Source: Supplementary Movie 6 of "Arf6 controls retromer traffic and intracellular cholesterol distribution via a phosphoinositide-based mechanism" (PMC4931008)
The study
The authors use immortalized mouse embryonic fibroblasts (MEFs) in which the gene for the small GTPase Arf6 can be deleted by tamoxifen-induced Cre, and study membrane traffic and lipid distribution in cells with and without Arf6.

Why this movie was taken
It is the knockout half of a pair; a separate movie shows a wild-type MEF filmed for comparison. The single cell shown is an Arf6 knockout MEF transfected with GFP-SNX6 and filmed 48 h later. SNX6 is a sorting nexin, part of the membrane-deforming subcomplex of retromer, which is involved in forming tubulo-vesicular carriers from endosomal membranes. Live spinning-disk confocal imaging, 60x objective, 100 ms exposure, 37 °C. One panel, one channel, shown in inverted grey, so darker means more GFP-SNX6. The printed clock runs from 0.0 to 119.4 s; many frames in the file are repeats. Scale bar 10 µm.

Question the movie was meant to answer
In a cell without Arf6, what shapes do the GFP-SNX6-labelled structures take, and how do they move and change over about two minutes?

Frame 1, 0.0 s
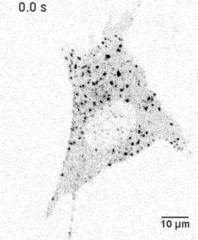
This fibroblast sorts cargo from its endosomes, and GFP-SNX6 marks the machinery that shapes the exits. SNX6 is a SNX-BAR protein: in other work, it pairs with SNX1 or SNX2, binds phosphoinositide-rich, curved endosomal membrane and helps draw it into tubules. Receptors gather in these tubules, which motors pull along microtubules until they break off as carriers, many bound for the trans-Golgi network. SNX6 also binds dynactin, linking the coat to dynein. Arf6 normally cycles between GDP and GTP, and its active form stimulates lipid enzymes such as PIP5-kinase. Deleting it could therefore alter the lipids that SNX-BARs read, and the movie tests how SNX6-coated membranes behave without it.

At the start, SNX6 is split between a diffuse cytosolic pool, largely absent from the nucleus, and many membrane-bound clusters, probably endosomes. They are dense in the cytoplasm along one side of the nucleus, with groups near the periphery and a few in the thin processes. Most are compact puncta, but some are oval or lined up in short chains, which could be stubby tubules or touching endosomes. The faint spots over the nucleus probably lie above or below it. No long tubule is clear, but one still frame cannot exclude brief ones.

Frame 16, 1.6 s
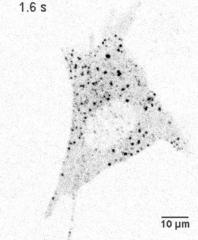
Over this 1.6 s most SNX6-coated endosomes stay almost where they were, jostling by a fraction of a micron, as expected of organelles tethered to or confined by the cytoskeleton. A few remodel. In the short chain between the nucleus and the upper cell edge, only the outermost endosome rounds up and steps away, by less than 1 µm; the rest stays together as a beaded string about 3.5 µm long. That fits loss of a thin SNX6-coated link at one end, or one neighbour drifting off. One of the largest structures becomes two-lobed, which could be budding, or two touching endosomes shifting.

At 0.8 s an endosome nearby carries a thin tail of about 2 µm that is gone by 1.0 s. A small punctum sat where the tail ends from 0 to 0.4 s and became linked to the endosome at 0.6 s, so a small carrier joining it fits as well as a brief tubule retracting. Either way the cell still has thin SNX6-coated membrane without Arf6, but one example says nothing about frequency or cargo. The diffuse pool and the puncta dim together by only 5–8%, as bleaching would do, so no wholesale recruitment or release of SNX6 is visible.

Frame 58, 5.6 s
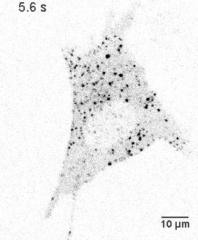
SNX6-coated endosomes part and meet over these 4 s, while most of the population still only jostles in place. The two-lobed structure noted earlier resolves into two: the smaller lobe stands apart by about 2.8 s, and by 5.6 s its centre lies about 2 µm from the larger body. That fits fission of a SNX6-rich domain or undocking of two endosomes that were only touching; a thin link could also remain between them.

The opposite happens on the other side of the nucleus, where two endosomes close from about 4 to under 2 µm apart, each moving 1–1.5 µm. Two more beside the lower cell edge come to touch. Motors on microtubules could drive such meetings, but the spots stay distinct, so fusion is not shown.

The 3–4 µm streak above the nucleus is what remains of the earlier chain. It has kept its place and its beaded profile since the start, dimming only slightly by 5.6 s. Such persistence suits a beaded tubule better than chance alignment, although endosomes sharing one track could also hold a row. Compact puncta still dominate without Arf6.

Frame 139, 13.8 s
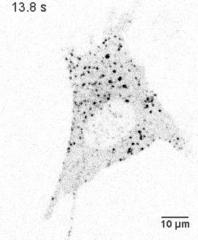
The cell still shows elongated SNX6-coated structures without Arf6. A faint, curved thread about 3 µm long crosses the nuclear area, presumably above or below the nucleus, and is clearest between 8.4 and 12.4 s. It lies along spots that have held that position since the start, so it is probably a standing structure seen more clearly rather than a new tubule. In the cytoplasm beyond the nucleus, four evenly spaced puncta line up over 4–5 µm by 11.2 s and persist. They could be carriers on one microtubule or SNX6-rich swellings along a thin tubule.

The two products of the earlier two-lobed endosome drift to about 3.5 µm apart, weakening the case for a lasting link. The endosome that carried the brief tail becomes two-lobed and sheds a small satellite by 12.4 s, through fission or undocking. Nearer the nucleus, two other endosomes meet, blend, then show as two lobes again, so docking fits better than complete fusion.

The bright endosome at the lower edge fades between 12.4 and 13.8 s, probably by leaving the focal plane. It did not run along the edge to the spot that strengthens there, because both are visible together at 12.4–12.8 s.

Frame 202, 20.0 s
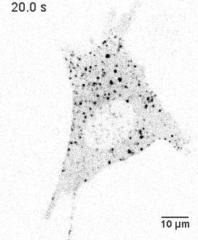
In this cell without Arf6, SNX6-coated endosomes still join and separate within seconds. The pair nearest the nucleus that had earlier met and blended now parts: the two lobes are about 1.5 µm apart at 14.8 s and over 4 µm apart by 20.0 s, as the smaller one moves steadily away from the cell-edge cluster. Such directed travel suggests motor pulling. The separation supports temporary docking, although brief fusion followed by fission is possible.

As this pair begins to part, a faint punctum beside it crosses about 1 µm in 0.4 s and reaches the small satellite shed earlier by the tail-bearing endosome. From 15 s the satellite returns to its parent, and from about 16 s they appear as one larger, still elongated body. A small carrier may thus have passed from one endosome to another, but its origin and fusion are not resolved. Meanwhile the smaller product of the earlier two-lobed endosome is met by a neighbour at 16–17 s, and the two stay distinct.

The row of four puncta loses its even alignment by 16 s, favouring separate carriers, though a tubule that broke up would look similar. The curved thread over the nucleus is less continuous by about 17 s, but its spots keep their places. Compact puncta remain the dominant form.

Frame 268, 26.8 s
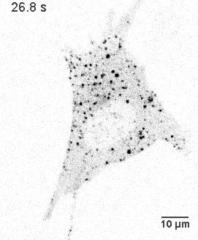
Without Arf6, the cell still draws out SNX6-positive projections, but they are brief. Between the nucleus and the pair of large endosomes, a compact endosome grows a beaded tail at 24.2–24.6 s, and a faint punctum lies beyond its tip, making a row about 4 µm long. The tail shortens by 25.6 s into a two-lobed body about 2 µm long, which swings round by 26.8 s, while the punctum stays behind, separate, about 3 µm away. That fits a tubule that retracts after releasing a small carrier, although a small vesicle passing on the same track could look similar.

The two products of the earlier two-lobed endosome come back together, from about 3.5 to 2 µm apart, mostly because the larger one moves. Such reversals suggest opposing motors or a shared track; recoil of an unseen link is possible. The tail-bearing endosome that rejoined its satellite becomes round by about 24 s, which modestly favours fusion there. The endosome group at the cell edge beyond the nucleus packs closer, probably by clustering, since lobes remain visible. Most other endosomes only jostle.

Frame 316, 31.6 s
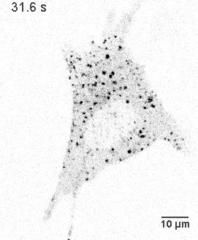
Without Arf6, the SNX6-coated endosomes now mostly meet and pair, with no new long tubule clear. The two products of the earlier two-lobed endosome touch by about 28.4 s, then pivot about each other: the larger swings to the opposite side of the smaller by 31.6 s, yet both lobes remain distinct. That fits docking, probably with a tether or motors on both membranes, rather than completed fusion.

Near the cell edge beyond the nucleus, an outer endosome moves inward about 2–3 µm to reach a neighbour by 29.2 s, and the two then look like one elongated body. A speed near 1 µm/s suggests motor transport. Dynein is plausible given SNX6's known dynactin binding, but the motor is not shown. This elongated shape arose by meeting, so a short rod need not be a tubule.

The two-lobed body left by the beaded tail is a straight rod at 27.4 s and resolves into two puncta about 1.5 µm apart by 28.4 s; the smaller one is dimmer by 31.6 s. The projection therefore did not simply retract. A bead probably pinched off, or two vesicles that had been touching moved apart.

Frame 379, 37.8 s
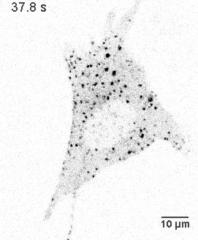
Without Arf6, a small SNX6-coated endosome and a larger one become linked by a thin bridge and then part. In the cytoplasm above the nucleus, a small punctum, separate since about 27 s, moves in to about 2.5 µm from a round endosome by 34.8 s, and the endosome shows a stub on that side. At 35.6 s a thin line joins them, about 3 µm in all; by 36.8 s it is gone, and the punctum stays where it was. Because the punctum was there first, it is not a carrier born from this projection. A short tubule touching a neighbour, or a weak link between docked endosomes, fits better.

SNX6 carriers also travel fast: near the cell edge a faint, slightly stretched spot covers about 3 µm in 1.2 s from 36.0 s and arrives beside the cluster, clearly motor-like.

The docked products of the earlier two-lobed endosome remain two lobes until 35.8 s, then within 0.4 s become one larger oval body. This could be fusion at last, or tighter overlap; staying single would favour fusion. In the edge group, membranes gather into a larger cluster while an elongated neighbour resolves into two puncta about 2 µm apart.

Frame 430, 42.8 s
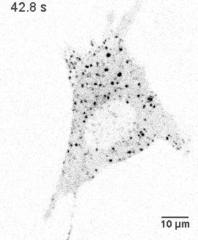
A long, thin SNX6-positive thread now reaches from an endosome in this Arf6-deficient cell. At the base of the upper process, a line grows clear from about 39.6 s and by 40.8 s runs roughly 4 µm from a dense endosome to a hooked tip, then holds to 42.8 s. It is a strong tubule candidate, although a fold of the nearby cell edge holding cytosolic SNX6 could look similar.

Elsewhere endosomes keep forming pairs and clusters. The merged product of the earlier two-lobed endosome turns from upright to oblique and moves about 2 µm toward the edge cluster, mostly after 40.4 s. It travels as one body. That modestly favours fusion, although two tightly docked endosomes could be pulled together.

Beside the nucleus, neighbouring endosomes press into a rod by 42.0 s, then show as separate lobes at 42.8 s, so this rod is probably a brief contact. At the base of the right-hand process, a third punctum closes on two others and they form one compact cluster by 42.0 s, probably by motor-driven gathering. Compact endosomes still predominate.

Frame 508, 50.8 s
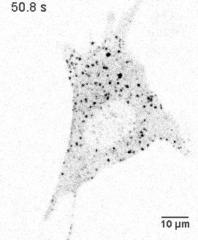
The thread at the base of the upper process persists in this Arf6-deficient cell. It stays attached to its dense endosome through about 48 s, then looks beaded, and the endosome slides off its end around 50 s while the thread stays. A tubule lasting over 8 s and then left behind fits fission near its base, though a static fold that the endosome merely touched is also possible.

Near the upper right edge, a compact endosome spreads by 44–45.6 s along a faint bar that already lay beside it, making a rod 2–3 µm long that lasts to 50.8 s. Because its outer end was there first, docking beside a standing punctum weighs as much as a stubby tubule. Another large endosome, round at 48.0 s, elongates by 49.4 s into a lobed body about 2 µm long, through either budding or a neighbour docking.

The merged product of the earlier two-lobed endosome takes up a faint bead by 45.6 s; the bead was already separate at 42.8 s, so docking fits better than a retracting projection. It broadens again by 50.8 s without splitting, modestly supporting fusion.

At the base of the right-hand process, the gathered cluster separates by 46.8 s, so that meeting was temporary. Farther up that edge, a small endosome comes into view just outside its group at about 43.4 s and looks elongated at 50.8 s.

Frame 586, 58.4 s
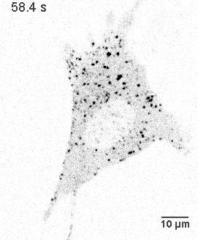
Without Arf6, an endosome is itself drawn out into a tubule. At the lower edge, beyond the nucleus, a compact SNX6-coated endosome lengthens from about 55 s, and by 57–58.4 s most of it has become a thin, curved tail about 2.5 µm long. No neighbour arrives to make this shape, so it is better evidence for tubulation than the many meetings. At the base of the upper process, the older thread stays in place while its endosome moves about 2.5 µm away by 52 s.

Most other length is still gained by meeting. The merged product of the earlier two-lobed endosome is approached from below by a small endosome, which starts about 3 µm away, closes in by 52.0 s and is no longer separate by 53.2 s. The body then becomes an oblique rod, longest around 56–57 s, and is shorter but still lobed at 58.4 s. Docking, perhaps followed by fusion, explains this best. Between it and the nucleus, three endosomes align over about 4 µm by 54.6 s, but the row breaks up by 58.4 s, as separate organelles on a shared microtubule would.

The elongated endosome near the right edge resolves into two puncta by 56.0 s, through fission or separation of a pair. The upper-right rod persists but looks shorter at 58.4 s.

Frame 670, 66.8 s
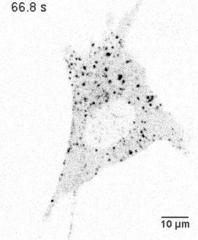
The tubule at the lower edge is the clearest sustained one so far in this Arf6-deficient cell. It extends to about 3 µm by 59–60 s, its tip beside another endosome, and keeps that thin curved form to 66.8 s. So SNX6-coated tubules here can last at least 9 s without breaking.

Other sites become more compact. In the cytoplasm above the nucleus, a two-lobed endosome rounds into a single body by about 64 s and stays round to 66.8 s. In the lower-left process, two puncta also become one. Fusion fits both, as does tight docking; retraction of a bud could also explain the first. Near the lower edge, a rod shortens to a compact endosome, with a small punctum about 2 µm away at 66.8 s. A carrier may have pinched off, but two touching endosomes could simply have separated.

The merged product of the earlier two-lobed endosome pivots from oblique to nearly upright without splitting, further favouring fusion, though its lobes persist.

Over the nucleus, the thin curved thread about 3 µm long is clear again by 65.6–66.8 s, at the same place as before. Its spots never left, so it is probably one lasting structure, not a new tubule. The upper-right rod also persists.

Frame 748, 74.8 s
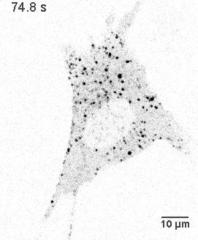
The lower-edge tubule collapses in this Arf6-deficient cell. It stays thin and about 3 µm long to about 69.6 s, while the small punctum that had separated from the large endosome nearby moves to its base and touches it at 70.0 s. By 70.8 s the tubule has become a short, denser oblique rod with no separate punctum. That fits retraction after a carrier fuses, or a docked vesicle lying over a tubule as it pulls in; no piece is seen leaving.

The merged product of the earlier two-lobed endosome stretches obliquely at 70.8 s, then pulls in and is nearly round by 74.8 s, without releasing a separate large lobe. That further supports fusion, though a partner stacked above or below would also look round.

The rod near the upper right edge now shows a dense end and a thinner tail. It has lasted almost 30 s, but its tail sits where a faint punctum stood before the dense endosome came, so a stable docked pair remains as likely as a stubby tubule. The thread over the nucleus fluctuates without leaving its place.

An isolated endosome toward the right edge fades within about 3 s after 72 s, more likely by leaving the focal plane than by shedding SNX6, since its neighbours keep theirs.

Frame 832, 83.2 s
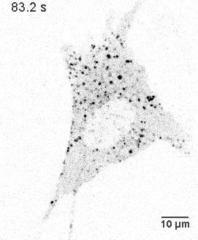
SNX6-coated endosomes keep clustering in this Arf6-deficient cell while a few elongated forms hold. In the group at the cell edge beyond the nucleus, the large endosomes pack into one tighter, still lobed cluster, and just beneath them two puncta become a single elongated body by 78.8 s, through docking or fusion. The large endosome near the upper edge resolves into two lobes at about 79–80 s and is drawn back into one by 83.2 s, either a failed budding or two tightly docked endosomes shifting. The merged product of the earlier two-lobed endosome stays compact, which supports fusion. A small endosome beside it dims by 80.4 s and is gone by 81.6 s; it may have fused or left focus.

Over the nucleus, the thin curved thread reaches about 4 µm from 80.4 s. It lies where the earlier one lay, so it is probably the same lasting structure, changing in clarity. The upper-right rod persists but now looks more evenly two-lobed, so a docked pair regains some weight against a tubule. Near the lower edge, the short oblique rod left by the tubule gives way to a steeper profile about 3 µm long, in line with several puncta, suggesting a shared microtubule or a short tubule.

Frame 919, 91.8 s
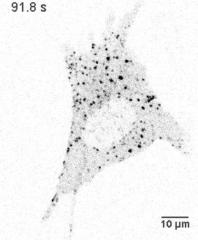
Without Arf6, an endosome in the lower-left process starts a tubule. Two endosomes there come together by 88.8 s, and from about 89.2 s the dense one sends out a thin straight projection along the process toward the cell body. It reaches about 2 µm by 90.4 s and 3 µm by 91.8 s, while its companion separates again to one side. Growth of one continuous line from a fixed body fits tubulation, probably pulled by a motor along microtubules in the process, better than crowded vesicles. Fainter SNX6-positive membrane lies beside and below it.

The opposite occurs near the lower edge. The steep profile stays elongated, though its shape varies, until 88.8 s, then gives way to a compact endosome by 90.4 s. That fits a short tubule retracting, or aligned vesicles coming together or moving away; no carrier can be followed leaving it.

The upper-right rod resolves into a dense endosome with a smaller bead or tail, so its two ends are not equivalent; a thin link is possible but not shown. The cluster at the cell edge opens into an oblique row, supporting docked endosomes rather than one fused body. The thread over the nucleus is more broken after about 86 s, though a faint arc remains.

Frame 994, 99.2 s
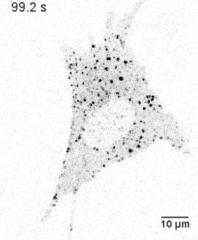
This Arf6-deficient cell now gives its clearest sign of a tubule breaking. In the lower-left process, the projection from the dense endosome keeps extending along the process and is a continuous line about 4.4 µm long by 98.6 s. A gap opens in its middle at 98.8–99.0 s, and by 99.2 s a stub remains on the endosome while a separate SNX6-positive piece lies about 4 µm away. Scission of a tubule fits best. A faint punctum already lay near the tip, however, so retraction that leaves this neighbour behind is possible, and cargo is not visible.

Docked endosomes also come apart. The cluster at the cell edge beyond the nucleus starts as a dense oblique row, loosens from about 94 s, and by 99.2 s shows at least five small endosomes, so contact fits better than fusion; motors could spread them.

The upper-right rod resolves by 95.6 s into a dense endosome and a small bead, about 2 µm apart at 99.2 s. The bead stands where a faint punctum has long stood, which favours undocking over a pinched-off tip. Near the upper edge, two puncta become one, by docking or fusion. An endosome between the largest one and the nucleus fades and is gone by 99.2 s, probably out of focus. Over the nucleus the thread is faint, its spots in place.

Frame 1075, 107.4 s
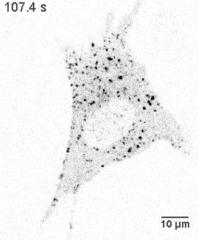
The SNX6-coated endosomes re-cluster without Arf6. At the cell edge beyond the nucleus, the five or more small endosomes that had spread out close up from about 103 s, and by 106–107.4 s several form two dense, touching bodies. Since this group has packed and loosened before, reversible docking, perhaps along shared microtubules, fits better than fusion. Beside the nucleus, two neighbouring puncta likewise draw together into a short rod by 104.8 s, so this elongated shape again arises by meeting.

In the lower-left process, the stub left by the broken tubule is absorbed into a compact endosome by 101 s, as a retracting remnant would be, and the detached piece is still separate then.

The dense endosome left from the upper-right rod drifts away from its bead, stays bright to 103.0 s and then fades within 1 s, probably leaving focus. The bead stays in place. Their parting favours a docked pair over a stubby tubule.

At 107.4 s, a large endosome farther above the nucleus lengthens obliquely to about 2 µm, and the largest endosome looks smaller with a slight extension. Either could be starting a short projection or touching a small vesicle. A faint streak of about 3 µm at the base of the thin lower process is another tubule candidate. Compact endosomes still dominate.

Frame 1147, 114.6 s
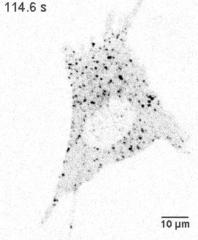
The largest SNX6-coated endosome in this Arf6-deficient cell begins to stretch toward a neighbour. In the cytoplasm above the nucleus it is nearly round at 108.6–111.0 s, so its slight extension at 107.4 s did not grow. A faint spot is visible about 2.5 µm away by 112 s, and from then the large endosome lengthens toward it, becoming an oblique, lobed body about 2 µm long by 113.4–114.6 s that nearly meets it. Budding of an SNX6-rich domain would fit, as would the small endosome docking; nothing detaches yet.

On the side of the nucleus nearer the lower-left process, two neighbouring puncta give way to a thin oblique rod about 2 µm long by 113.4 s, a stubby tubule candidate or an aligned pair. The streak at the base of the thin lower process shrinks to a small punctum, by retraction, breakage or loss of focus.

In the cluster at the cell edge, the lower dense body resolves into two puncta by 114.6 s while the upper members stay packed, again favouring reversible docking over fusion.

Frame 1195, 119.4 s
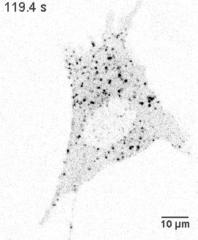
The largest SNX6-coated endosome, which had lengthened toward a faint neighbour, now divides its signal with it. The pair looks two-lobed to 117.0 s, a thin bridge is visible at 117.6–118.0 s, and by 119.4 s two bodies of similar brightness sit about 3 µm apart. From 114–116 s to the end the larger one loses about a quarter of its signal while the other grows, which fits an SNX6-rich domain splitting off into the neighbour. A docked neighbour sharpening in focus is less likely to dim its partner, but a shared change of focus cannot be excluded.

The cluster at the cell edge packs again from about 117.8 s, its inner neighbour broadening as two puncta join, in keeping with reversible docking. The thin rod near the lower-left process shortens to a compact endosome, so it was brief, while the dense endosome in that process fades, probably by moving or losing focus.

Over two minutes, this cell without Arf6 kept SNX6 on mobile, mostly compact endosomes, with a few thin tubules of 3–4 µm, one of which seemed to break. Whether Arf6 loss causes that needs comparison with wild-type cells.

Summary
SNX6 belongs to the retromer-associated SNX-BAR coat, which in other work binds curved, phosphoinositide-rich endosomal membrane, draws out tubules that become cargo carriers, and binds dynactin [PMC2714578]. In this Arf6-deficient fibroblast, GFP-SNX6 stays divided between cytosol and many endosomes throughout, densest on one side of the nucleus. Most endosomes jostle in place, while a few travel micrometres, probably pulled by motors: one at about 1 µm/s near 29 s, and a faint carrier near 2–3 µm/s at 36–37 s.

Endosomes repeatedly meet and part. A two-lobed body separates by 2.8 s, its products touch again near 28 s and look like one body from about 36 s. What is probably the same body gives up a second lobe by 119.4 s, so its fusion remains unproven. A few endosomes grow thin tubules. At the lower edge, one is drawn out to about 3 µm from 57 to 70 s and then collapses. In the lower-left process, one grows from 89 s to about 4.4 µm and parts in the middle near 99 s, the best candidate for scission. Compact endosomes predominate from start to finish.

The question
Largely answered for this cell. Without Arf6, SNX6 structures are mainly compact puncta, with some lobed bodies, short rods and a few thin tubules of 3–4 µm (57–70 s; 89–99 s; and, if it is not a fold of the cell edge, a hooked thread at the base of the upper process from about 40 s). Most structures jostle; some move directionally, pair, cluster and separate. Many elongated shapes arise when puncta meet: the link at 35.6 s reaches a punctum that was already there, and the upper-right rod seen from 45.6 s ends as an endosome leaving a standing bead. The 0.0, 26.8, 50.8, 91.8 and 119.4 s frames show that the compact form persists. The one wild-type cell filmed for comparison also has mostly compact SNX6 endosomes, fewer and more crowded round the nucleus. A simple shape count scores about one-fifth of objects as elongated in both cells, but it cannot tell tubules from docked pairs. One cell of each kind, without cargo, cannot show what Arf6 loss changed.

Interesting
Endosomes repeatedly pack and loosen at one site on the cell edge beyond the nucleus (dense at 83.2 s, spread at 99.2 s, dense again by 119.4 s). This could be a docking hub, perhaps where microtubules converge. I am confident of the clustering, not the cause. Imaging microtubules, then applying nocodazole or inhibiting dynein, would test it.

The tubule in the lower-left process grows along the process toward the cell body, as a motor pulling along parallel microtubules would make it do. I am confident of its growth and of the gap near 99 s, less that the far piece is new, since a faint punctum lay near the tip. Faster imaging with a cargo such as CI-MPR and a dynein inhibitor would test it.

The curved thread over the nucleus holds one place throughout, varying only in clarity. It may be a tubule or a row of vesicles resting on the nucleus, or a groove in the nuclear envelope filled with cytosolic SNX6. My confidence in any of these is low. Rapid z-stacks with a nuclear envelope marker would distinguish them.

